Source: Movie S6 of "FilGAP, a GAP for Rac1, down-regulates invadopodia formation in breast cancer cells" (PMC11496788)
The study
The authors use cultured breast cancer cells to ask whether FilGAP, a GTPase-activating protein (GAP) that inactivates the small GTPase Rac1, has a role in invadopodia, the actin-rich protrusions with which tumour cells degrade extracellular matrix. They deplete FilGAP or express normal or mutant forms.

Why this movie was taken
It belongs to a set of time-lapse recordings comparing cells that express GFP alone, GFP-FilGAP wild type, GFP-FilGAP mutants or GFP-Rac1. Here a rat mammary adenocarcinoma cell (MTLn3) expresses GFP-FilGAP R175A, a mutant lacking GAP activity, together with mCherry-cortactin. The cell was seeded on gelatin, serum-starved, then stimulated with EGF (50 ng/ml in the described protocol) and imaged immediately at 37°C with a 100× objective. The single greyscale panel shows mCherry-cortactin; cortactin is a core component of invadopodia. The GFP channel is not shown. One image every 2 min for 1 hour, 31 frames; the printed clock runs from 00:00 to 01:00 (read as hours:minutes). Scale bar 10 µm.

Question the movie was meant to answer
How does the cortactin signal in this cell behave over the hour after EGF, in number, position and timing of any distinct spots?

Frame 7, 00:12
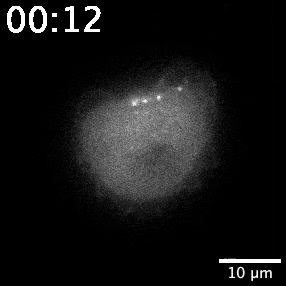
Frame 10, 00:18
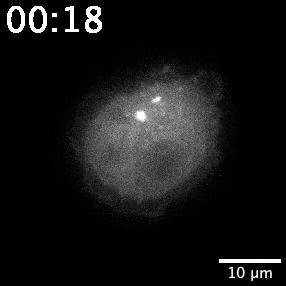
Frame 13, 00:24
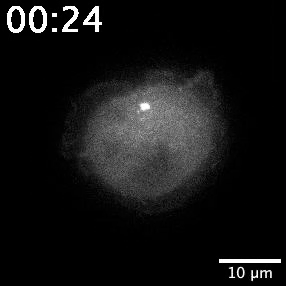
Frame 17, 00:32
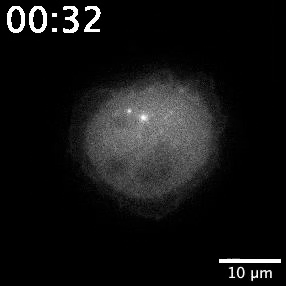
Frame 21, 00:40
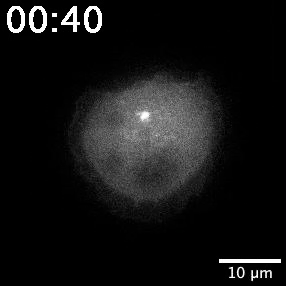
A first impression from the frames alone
Separate cortactin sites approach one another from different sides before one remains. Seen: from 00:14 to 00:22 the inner site shifts by about 1 µm, while from 00:18 the original site moves along the body edge and then inward, so the gap closes from both sides before the lobed patch at 00:26. Later a third site, faint at 00:28 and distinct at 00:32, moves toward the main spot and is gone by 00:36. The weak corner dot does not take part, so stage drift cannot explain this. Inference: the sites may ride cortical actin flow converging on a local contractile focus, or may be actin-coated endosomes gathering near the centrosome and fusing. Either would differ from the usual picture of a precursor that forms and matures where it starts. The notes treat the two encounters separately; the shared feature is convergence.

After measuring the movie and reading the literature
One cortactin spot slides inward; its neighbour fades
In one cancer cell given a growth factor, one bright cortactin spot appeared to move about 4 µm inward to near where a neighbouring spot had just faded, so most of what looked like two spots converging is one spot moving while the other fades.

Spot identity, fusion and force cannot be tested here: frames are 2 min apart, bright spots are clipped, and only cortactin is shown. What follows concerns one cell and two encounters.

The first reader saw separate cortactin sites approach from different sides until one remained. The outer half holds. From 00:14 to 00:30 the outer site moves about 3.9 µm inward, in steps of 0.7-1.1 µm during its main run. The corner dot moves less than 0.4 µm between 00:14 and 00:26, though it was undetected in four frames between.

The other half fails. The inner site shifts about 1.3 µm, but at right angles to the line joining the sites, so it does not help close the gap (coordinates). It also fades before contact: 112 at 00:20, 71 at 00:22, 14 at 00:24, with noise of 5.7. Three measurements cut against a simple fade: a small remnant may have shifted out of the fixed aperture, the outer spot brightened at 00:24, and the lobed patch at 00:26 includes a maximum where a faint satellite had been. Limited joining is therefore possible. The third site takes one measured step of 0.54 µm toward the main spot and is gone 2 min later; fading and fusion look alike. A bright spot present only at 00:28 shows that sites can come and go between frames.

Other movies do not support general convergence. Clear two-sided merging appeared in 0 of 5 opened. Of 32 tracks in them, 18 go inward in the lab frame but only 14 relative to the cell. In the R39C cell two early sites separate and one late bright site persists; in the Rac1 cell a large pair drifts in parallel. One fast, long inward run of similar size occurs in 1 of 32 tracks, in the mock cell, unchecked by eye.

The best account is one mobile invadopodium-like site with independent turnover of neighbours. Leading-side assembly is an inference from one two-peaked frame. Flow and endosome explanations are untested; the corner dot and the mixed tracks speak against flow, and the paper's ventral dots in fixed cells against endosomes.

The source paper counts emerging spots; in the text read it does not describe their movement, and Fig. 4F stops at 10 min, before the event. Fig. 5 was not opened. Motile invadosomes, with fusion and splitting scored, are in print (PMC5773524), as are mobile carcinoma invadopodia (PMC10108171). This adds one example.

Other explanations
(1) True coalescence of moving sites, about 18%. For: lobed f14 patch, outer flux rise, third-spot step. Against: inner site nearly lost before contact, and not moving toward the outer one; brightness sum untestable.
(2) No transport, only death and nearby rebirth, about 14%. For: one-frame spot at f15; 5 of 10 tracks in this movie last one frame. Against: graded direction of the outer path. Not excluded at 2-min sampling.
(3) Cortical flow toward a contractile focus as sole cause, about 5%. For: in this movie 4 of 4 tracks go inward in the lab frame, 3 of 4 in the cell frame. Against: the corner dot is not carried; 14 of 32 tracks inward elsewhere, which meets the first reader's own refuting condition as far as this small sample can. No flow or myosin data.
(4) Actin-coated endosomes meeting at the centrosome, about 3%. Against: the paper shows MTLn3 cortactin/FilGAP dots at the ventral surface in fixed cells (Fig. 4B). No marker here, so not strictly excluded.
(5) Stage drift or repeated frames: rejected for the outer path (corner dot; no duplicates). Focus change could contribute to the inner fade, but the outer spot brightened in the same frames.

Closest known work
Nearest opened: PMC5773524: invadosomes of Src-transformed NIH fibroblasts are motile, motility depends on liprin-α1, and the Methods give rules for scoring invadosome fusion and splitting. Same: lateral motion and fusion/split are recognised events. Differs: cell type, no EGF. Left as new: only one further example, in an EGF-stimulated MTLn3 cell with GAP-dead FilGAP.
PMC10108171 (opened): nasopharyngeal carcinoma invadopodia become laterally mobile under LMP1 plus TNFα; under single stimulation they stay put, dissipate and re-form elsewhere. Same: both behaviours suggested here. Differs: cells, stimulus.
PMC5062568 (opened): actomyosin-dependent directional flows in dendritic-cell podosome clusters. Differs: dense clusters, flow measured.
PMC4103095 (opened): automated tracking of LifeAct puncta; most last one frame. Same: short-lived majority.
PMC10006204 (opened by keyword) and PMC8130409 (opened by keyword): nothing on invadopodia convergence in the passages returned.
PMC5765046 (abstract only): podosome rosette fission.
Yamaguchi 2005 and Oser 2009 (MTLn3, cited by the source) could not be opened under ids tried from memory; that the former describes motile short-lived invadopodia is memory only.

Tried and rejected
Whole-cell phase correlation for drift gave noisy shifts up to 4 px on nearly textureless cytoplasm, so the corner dot was used; these shifts do not agree with it and are a weakness. Brightness conservation as a fusion test failed because of clipping. Inward-bias tracking in 5 other movies came out negative (14 of 32 in the cell frame, 18 of 32 in the lab frame); all 3 S4 tracks go inward in the lab frame but only 1 of 3 in the cell frame, because that cell moves and changes shape. Detection thresholds were lower for S1 and S2. The main-movie track f2-31 (3.8 µm inward) depends on the f13-f14 link and is not independent evidence.

